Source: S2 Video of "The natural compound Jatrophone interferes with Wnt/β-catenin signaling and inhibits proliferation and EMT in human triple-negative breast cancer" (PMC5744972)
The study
The authors treat triple-negative breast cancer cell lines with jatrophone, a diterpene from Jatropha plants, and test its effects on Wnt/β-catenin signalling, growth, cell death, the cell cycle and migration.

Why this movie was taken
It is the treated half of a scratch-wound assay; S1 Video is the vehicle control. A confluent layer of MDA-MB-231 cells in a 96-well plate was scratched with a mechanical wounder, washed, and given jatrophone (2 µM in the text) in complete medium. Imaging was on an IncuCyte S3 live-cell system. There is one panel, in greyscale, with no fluorescent marker described. The paper does not explain the dark and light shading; it may be a software wound mask, and whether it is redrawn in each frame is not stated. There are 10 frames; the printed clock runs from day 0, 0:00 to 18:04, about 2 h apart if evenly spaced (the paper says 16 h are shown). Scale bar in µm, probably 300.

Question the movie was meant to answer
What do the cells at the wound edges, in the layer and in the gap do over time under jatrophone?

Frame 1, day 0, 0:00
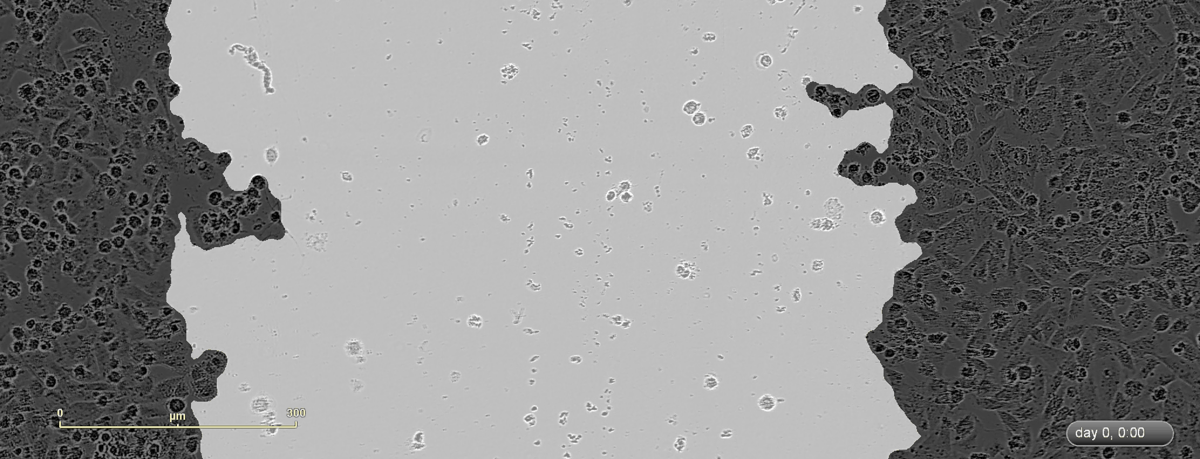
MDA-MB-231 cells are mesenchymal-like breast cancer cells. Facing free space, such cells normally polarise, push out actin-driven lamellipodia, grip the substrate through integrin adhesions and pull their rear forward. Because they lack strong E-cadherin junctions, they tend to invade a scratch as loosely connected individuals rather than as a sealed sheet. The experiment asks whether jatrophone, tested here as a Wnt/β-catenin inhibitor, changes that response. Fewer divisions or more deaths would also slow closure, so the fate of the layer matters as much as the edge.

At time zero the wound is fresh: two cell layers face each other across roughly 0.9 mm, if the bar is 300 µm. The ragged margins and small tongues of cells left jutting into the gap were probably made by the scratching tool, since migration has had little time to act. Rounded cells and fragments in the gap are probably wounding remnants that survived the wash. Spread, elongated cells dominate the layer on one side, whereas the other carries many round, refractile cells, singly and in clusters, among flatter ones. These could be mitotic, loosely attached, injured or dying cells; one frame cannot decide, and it is too early to blame the drug. The dark shading probably marks software-detected cell area, so its outline only approximates the true edge.

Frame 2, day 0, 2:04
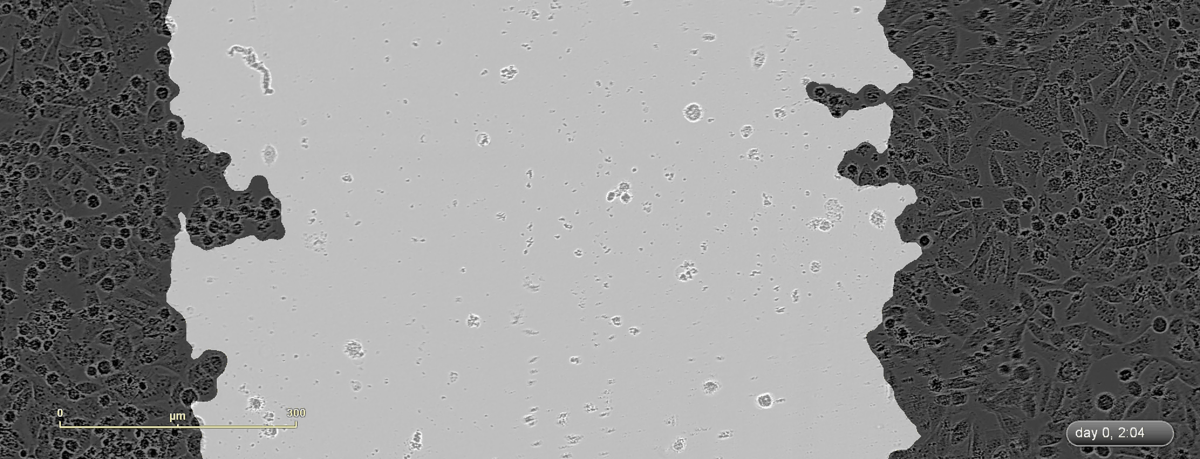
Neither wound edge has clearly advanced after two hours: no spread, polarised cell crawls into the gap, and the small tongues keep their positions. MDA-MB-231 cells often need time after scratching to repair torn edges, rebuild adhesions and polarise, so an ordinary lag could contribute. Yet in the vehicle well thin lamellae already reach past parts of the original edge at this time, so the treated edge is starting late. The shading's outline repeats in fine detail, so it is probably a mask fixed at time zero rather than a record of the current edge.

The layer is still active. Many cells on the better-spread side now have distinct, spindle-like or polygonal outlines with smooth spaces between them, though sharper focus could add to this. Deep in that layer a broad, flat cell has probably already pulled in, since a large sphere on bare ground lies where it was. Another large round cell is in nearly the same place in both frames, so it could be held in mitosis or poorly attached.

Most gap remnants remain rounded, but a few that were compact at the start have become dimmer, slightly larger and granular. They may have begun to attach and flatten, as rounded remnants also do in the vehicle well, so some grip was available early; swelling could look similar.

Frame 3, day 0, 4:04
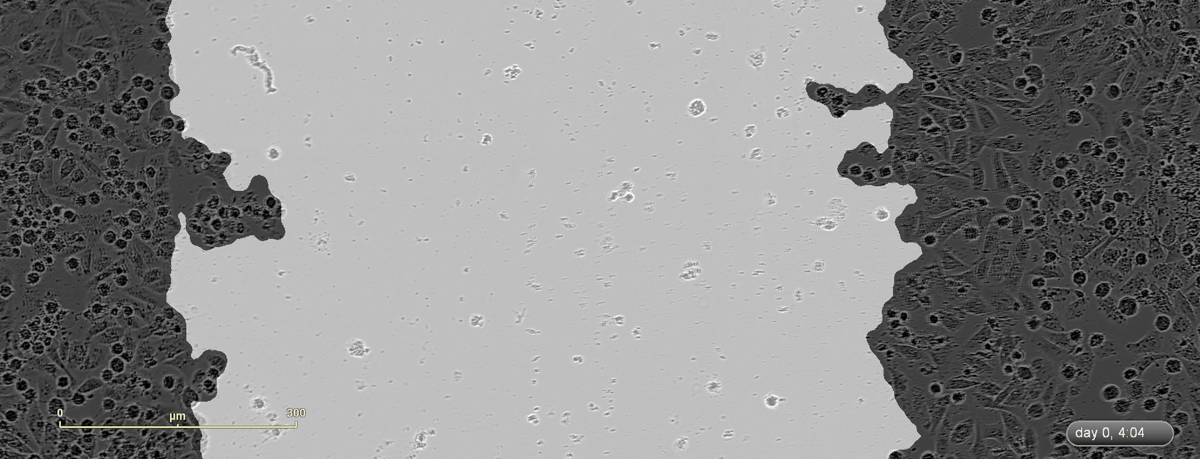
The cells of the better-spread layer are now rounding up in large numbers. Several places that held flat, polygonal or spindle-shaped cells two hours ago now hold compact, dark-centred spheres, and the smooth spaces around some of them have widened; spheres there have risen from roughly 200 to 340 per mm², while the vehicle layers hold about 100. Rounding means that integrin adhesions are being released while cortical actomyosin pulls the cell into a ball. Normal mitosis seems an unlikely sole cause: it occupies only about a tenth of the cycle (PMC4049640), so few cells should be round at once, as in the vehicle well. The large sphere noted earlier still sits almost where it was, which fits mitotic arrest or weak attachment better than a normal division. Stress-induced detachment or early death is also possible, but I see no clear wave of blebbing or fragmentation.

Neither edge has visibly advanced, whereas whole vehicle cells have now spread past their starting edge. Two gap remnants that had looked flatter are compact spheres again, so any early attachment there has probably failed. Cells losing their grip could not pull forward, so the stalled edge is more than the ordinary lag. The contrast points to the treatment, although one well of each cannot exclude a difference between wells.

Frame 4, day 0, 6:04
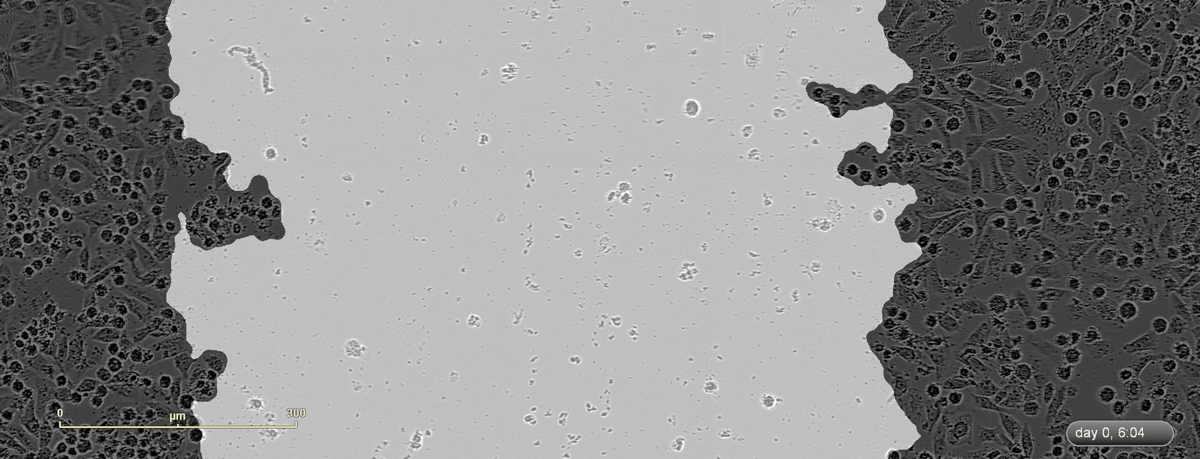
The better-spread layer keeps losing its grip on the substrate, and the loss now includes cells at the wound margin. Places beside the edge that held flat cells or smooth ground now contain compact spheres, and a large new sphere has formed deeper in, where cells were still flattened. Spheres in this layer have climbed again, from about 340 to 490 per mm², the steepest rise so far. Smooth, apparently bare patches have widened between the survivors, as expected if cells pull in their spread area while adhesions fail and cortical tension takes over.

Several spheres, including the large one followed from the start, persist across the two hours. That further weakens routine mitosis as the main explanation, though arrest remains possible. A few adjacent round pairs could be daughters or simply neighbours that rounded; I cannot tell. Widespread fragmentation is still not evident, so death is unproven.

Some cells stay spindle-shaped, a few pointing toward the gap, so the response is uneven. Yet none has clearly crossed into it, while scratched vehicle cells are already crawling in and keep few spheres. A simple starting lag or wounding stress alone therefore fits poorly, and jatrophone's effect on attachment, perhaps as toxicity, is the likelier cause.

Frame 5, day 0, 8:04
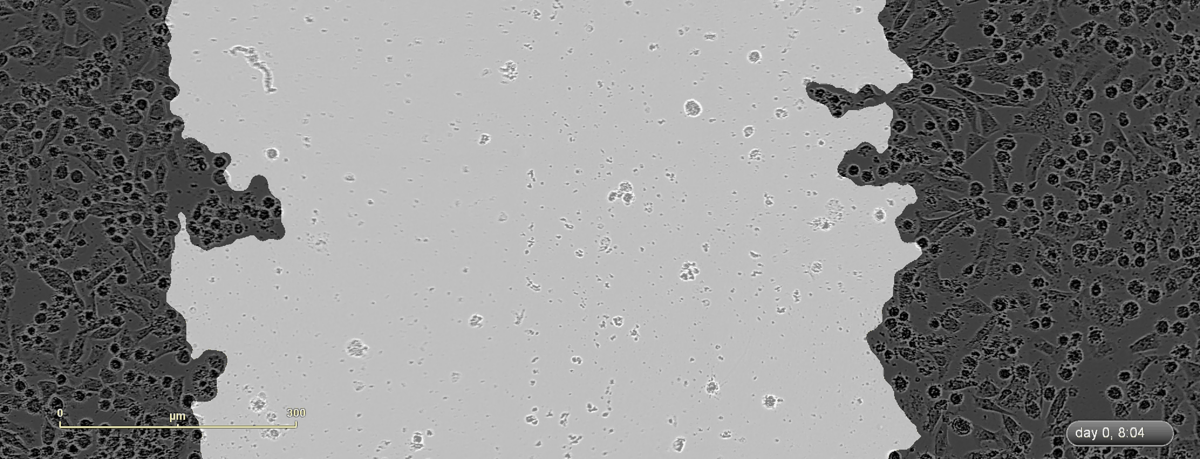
The layer is loosening and rearranging without producing a migrating front. At one wound margin, an elongated cell lying along the edge and its ragged neighbour have given way to two adjacent spheres. They may be two cells that each rounded up, or daughters of one division; two-hour sampling cannot separate these. Either way, the margin has lost a spread cell of the kind needed to crawl outward.

Adhesion has not failed everywhere. In the same, more crowded layer, a broad tapering cell now lies beside a bare patch where mainly small spheres and open ground were seen, and triangular and spindle-shaped cells stand out nearby. Some cells can therefore still spread or shift, which argues against uniform acute killing, and part of the widening bare space may come from cells moving together as well as shrinking.

In the gap, one dim, ragged remnant now appears as a compact sphere. It had been compact at the start and looked flatter from 2:04 to 6:04, so it has probably lost a weak hold it had gained; no remnant clearly spreads now. In the vehicle well, cells continue into the gap at this time, so jatrophone is probably impairing attachment and directed migration, with toxicity still possible.

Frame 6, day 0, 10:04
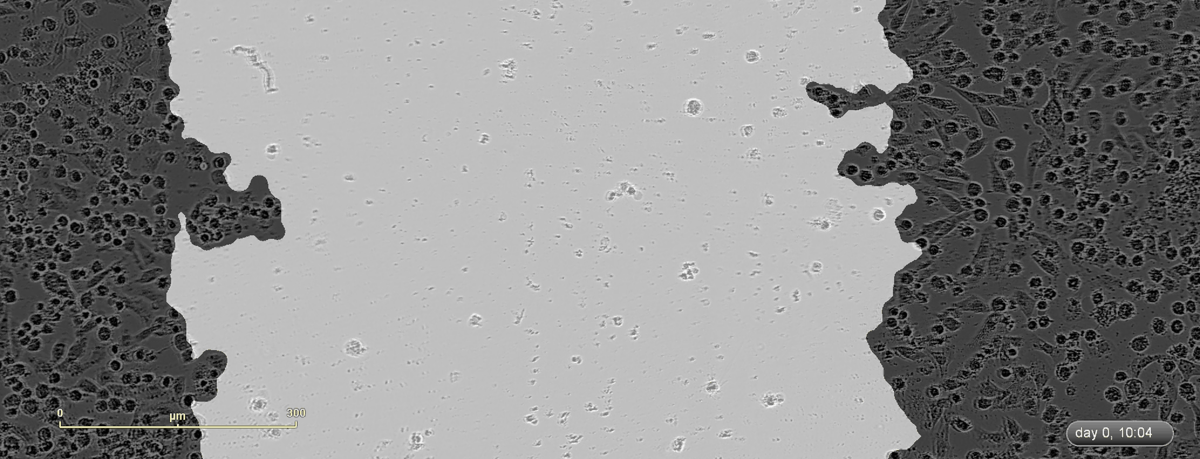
Spread cells in both layers are still contracting, including some that had looked well attached. In the crowded layer the broad tapering cell beside the bare patch has shortened into a compact, granular body. A thin line remains along its former flank, possibly a retraction fibre or a neighbour's edge. Long cells lying nearer the edge have given way to rounded cells and smooth ground, and a large sphere now sits about where a plump spindle cell lay. In the better-spread layer a very broad, flat, granular cell has drawn in to a tall, narrow body with bare ground beside it.

Rounding of this kind probably reflects adhesion loss under continued actomyosin tension; in other cells, partial loss of adhesion is enough to trigger it outside mitosis (PMC10165398). Slightly softer focus may exaggerate the fading of the thinnest cells, but not these changes in shape. Some spindle-shaped cells persist in both layers, so the response remains uneven.

No cell has clearly entered the gap. Two round remnants there now carry a pale, smooth bulge, probably a membrane balloon, which suggests injury in those cells at least. After ten hours, failing adhesion could explain the stalled edge; damage is likely in a few cells, but death of the layer is not established.

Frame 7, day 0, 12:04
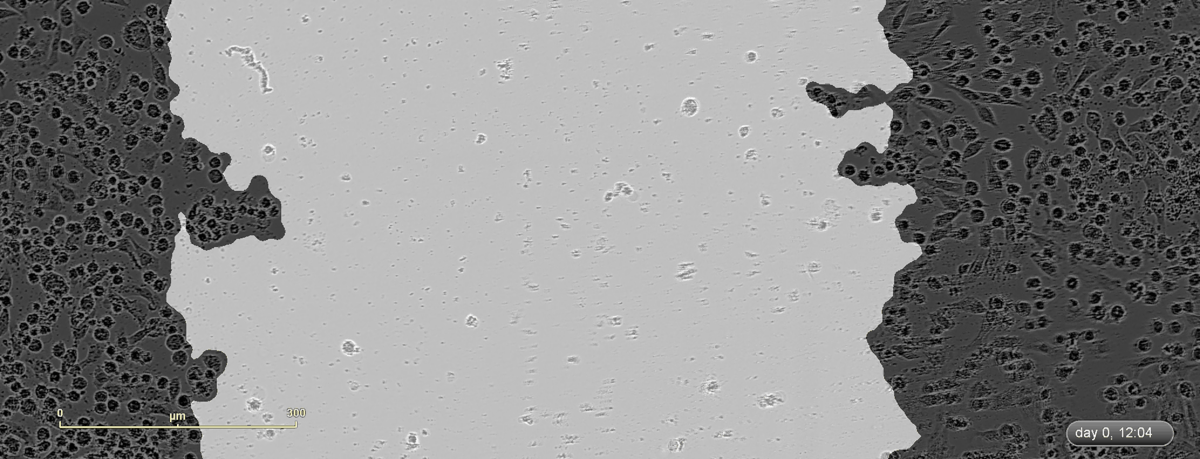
Spread cells near the crowded layer's wound margin are still giving up their shape. The most striking is a very broad, flat cell just behind the margin, which has pulled itself into a single sphere about 35 µm across, roughly twice as wide as most round cells, leaving bare ground around it. Its size suggests a large, perhaps polyploid cell rather than an ordinary one. Nearer the lower tongue, a spindle-like cell beside a rounded one has probably become a sphere itself, since two round cells now sit side by side there. Further back, the former tapering cell is a coarse, rounded oval and the thin line along its flank is no longer distinct, as expected if its last attachments there are being lost.

Adhesion still persists in part: long, tapered cells remain between the spheres. They look clearer mainly because focus improved on this side, so I would not call this recovery; focus worsened in the opposite layer, so fading there is not evidence of cell loss.

Cells and gap remnants shifted together by a few micrometres, a field shift rather than migration, while the shading stayed put, supporting a fixed mask. The pale bulge on one shrunken gap remnant has enlarged, as expected if its membrane is ballooning. No cell has clearly entered the gap after twelve hours.

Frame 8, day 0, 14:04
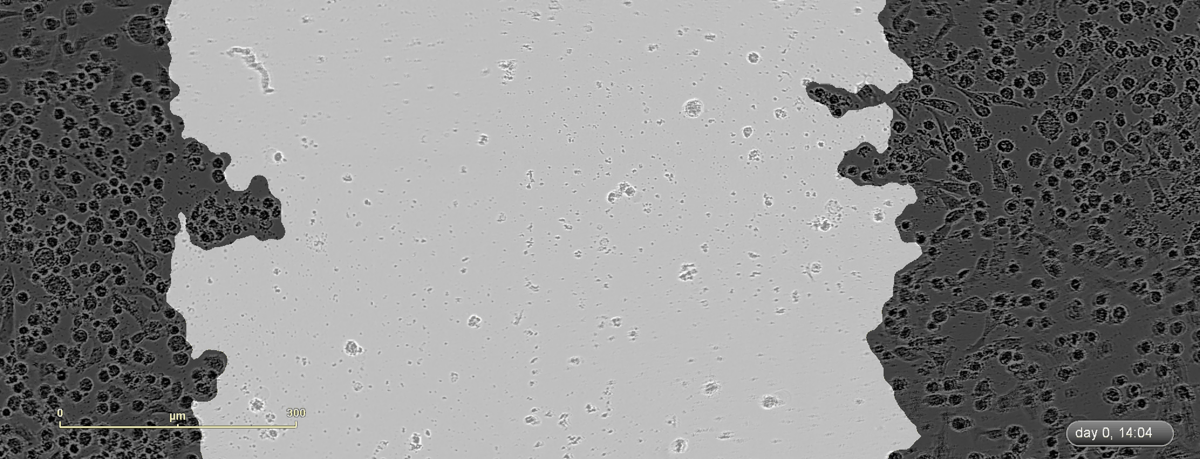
Spread cells near the margin of the better-spread layer, where focus has partly recovered, are now drawing in their tails. A spindle cell near the margin has become a teardrop, its body a ball while a thin tail still holds behind. A neighbouring spindle cell has probably become a sphere, and an oval cell farther in has lost its short tail and rounded up. This suggests retraction towards the cell body as the remaining adhesions fail under actomyosin tension. Rear retraction also occurs in crawling cells, but here I see no leading lamellipodium and little net displacement.

A few pale, smooth-edged discs now appear beside cells, and one rounded cell seems to carry a smooth bulge. Sharper focus could have revealed some, but similar pale balloons have been visible on gap remnants since about 10:04, so they are probably real membrane blebs or balloons. They favour injury or death over simple detachment in those cells, though no viability marker is present.

Some long, tapered cells still hold on. No cell has clearly entered the gap after fourteen hours and its remnants are not spreading, whereas vehicle cells of the same age in the assay are elongated and well inside theirs.

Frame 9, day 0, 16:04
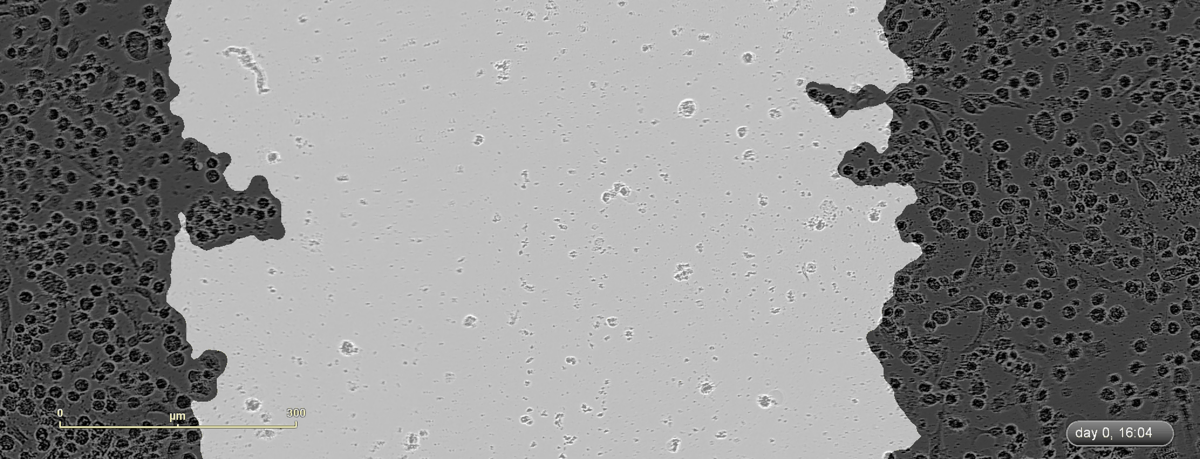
Cells near the crowded layer's margin are still drawing in their long processes. One elongated cell is now a compact, nearly round body with little of its tail left, moved only a few micrometres relative to its neighbours. Rear retraction with so little forward movement fits loss of adhesion better than crawling. The slender cell beside it and another spindle closer to the edge stay tapered, so attachment is failing cell by cell, not everywhere at once.

Most round cells keep their places relative to one another, including those clustered in the margin's tongues. They are evidently still held loosely to the substrate or to each other. A large sphere farther back looks more ragged, but sideways smearing of the image here makes this poor evidence of fragmentation or death.

Cells and remnants again shifted together under the fixed mask. Still no cell has clearly entered the gap at sixteen hours, although vehicle cells have long been migrating in theirs. An ordinary starting lag therefore cannot explain the stall, and jatrophone is the likeliest cause, subject to replicate wells.

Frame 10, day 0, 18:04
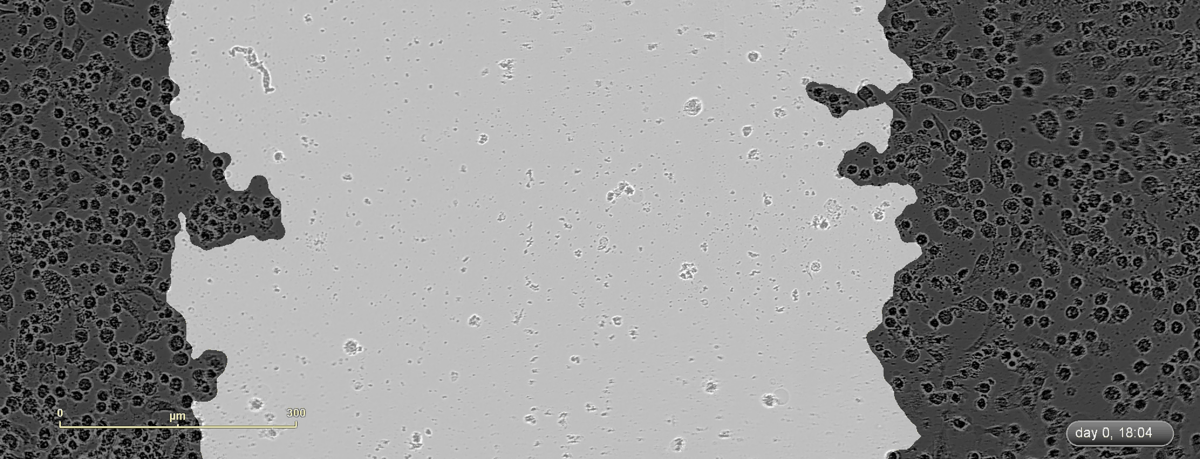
The layers end in much the same stalled state, with most round cells keeping their neighbours and rounding continuing only here and there. On the crowded side, a pointed cell that had held its long shape at the margin is now a sphere against its round neighbour. Near the base of a tongue, a dim, loosely outlined cell has also given way to a compact sphere beside another. Both have probably rounded up, though a division between frames could also leave such a pair.

Sharper focus on this side shows several tapered cells, including a spindle by the margin, still holding their long shape. They lie almost where they were, so they keep some adhesion without using it to crawl. A large oval cell stays coarsely granular in the sharper view, so its texture is probably real, perhaps from surface folding, blebbing or vacuoles; a large sphere near it also remains ragged and may be breaking down. In the opposite layer, partly smeared, the teardrop cell near the margin has probably lost its tail and rounded.

After eighteen hours no cell has clearly entered the gap and spheres number roughly 650 to 700 per mm², against 50 to 110 in the vehicle well, whose cells have populated about the first 100 µm of theirs. Failed attachment and polarity, probably with toxicity, fit better than a selective migration block; jatrophone is the likely cause, but replicate wells are needed.

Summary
MDA-MB-231 cells normally close a scratch by polarising toward free space, extending actin-driven lamellipodia, gripping through integrins and retracting their rear. Vehicle cells did this: lamellae passed the original edge by 2:04, whole cells by 4:04, and by 18:04 elongated cells had populated about the first 100 µm of the gap. Under jatrophone, cells did not. At 0:00 one layer was mostly spread and elongated, while the other already held many round cells. At 2:04 the edges were still. By 4:04 many cells in the better-spread layer had rounded, and by 6:04 the loss of spreading reached its margin; spheres there rose from roughly 200 to 490 per mm². Between 8:04 and 16:04 individual spindle and broad cells shortened, drew in tails or became spheres with little displacement, while bare ground widened between them. By 18:04 round cells dominated both layers, at about 650 to 700 per mm² against 50 to 110 under vehicle, although some tapered cells persisted. Rounding of this kind probably reflects failing adhesion under continued actomyosin tension. Most round cells stayed near their neighbours, so they were not wholly detached. The shading is a fixed mask, so cell shapes are the evidence.

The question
The movie answers what happened: no cell visibly migrated into the gap, the edges did not advance, and the layers progressively rounded up. A few gap remnants flattened slightly at 2:04 but were round again by 4:04 to 8:04, and some later carried pale membrane balloons. Comparing 0:00 with 6:04 shows the early rounding, 10:04 and 14:04 show it continuing, and 18:04 shows the open gap. The vehicle movie makes jatrophone the likely cause, because scratched vehicle cells stayed spread and migrated. One caution is that the treated well already held about two to five times more spheres per area at 0:00, so wells may have differed or the drug had already acted; replicates are needed. Why the cells rounded is not shown. Lost attachment, toxicity and mitotic arrest could each contribute, and nothing here reports viability or β-catenin. A selective block on migration is a poor fit, because the layer itself deteriorated.

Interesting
1. Rounding was widespread by 4:04 and absent from the vehicle layers. This could mean a fast effect on adhesion or the cytoskeleton, perhaps before altered Wnt target genes could matter. I am confident of the rounding, not its cause. Test with drug washout, paxillin and actin imaging, and a β-catenin reporter, sampled every few minutes from before drug addition.

2. Rounding was uneven: some cells kept tapered shapes to 18:04. They may differ in adhesion strength, cell-cycle stage or drug sensitivity. I am fairly sure some persist, but not that the same cells resisted throughout. Test by tracking nuclear- and FUCCI-labelled cells, then staining for integrins.

3. Several round or oval cells are far larger than their neighbours. Two came from very broad, flat cells that pulled in between 8:04 and 12:04: the granular oval in the better-spread layer and a sphere about 35 µm across near the crowded margin. Their size therefore came partly from already large, perhaps polyploid cells, so swelling need not explain it, though fusion remains possible. I am confident of the size and the contraction, but not of ploidy. Test with a DNA dye, phospho-histone H3, annexin V and a membrane-integrity dye.

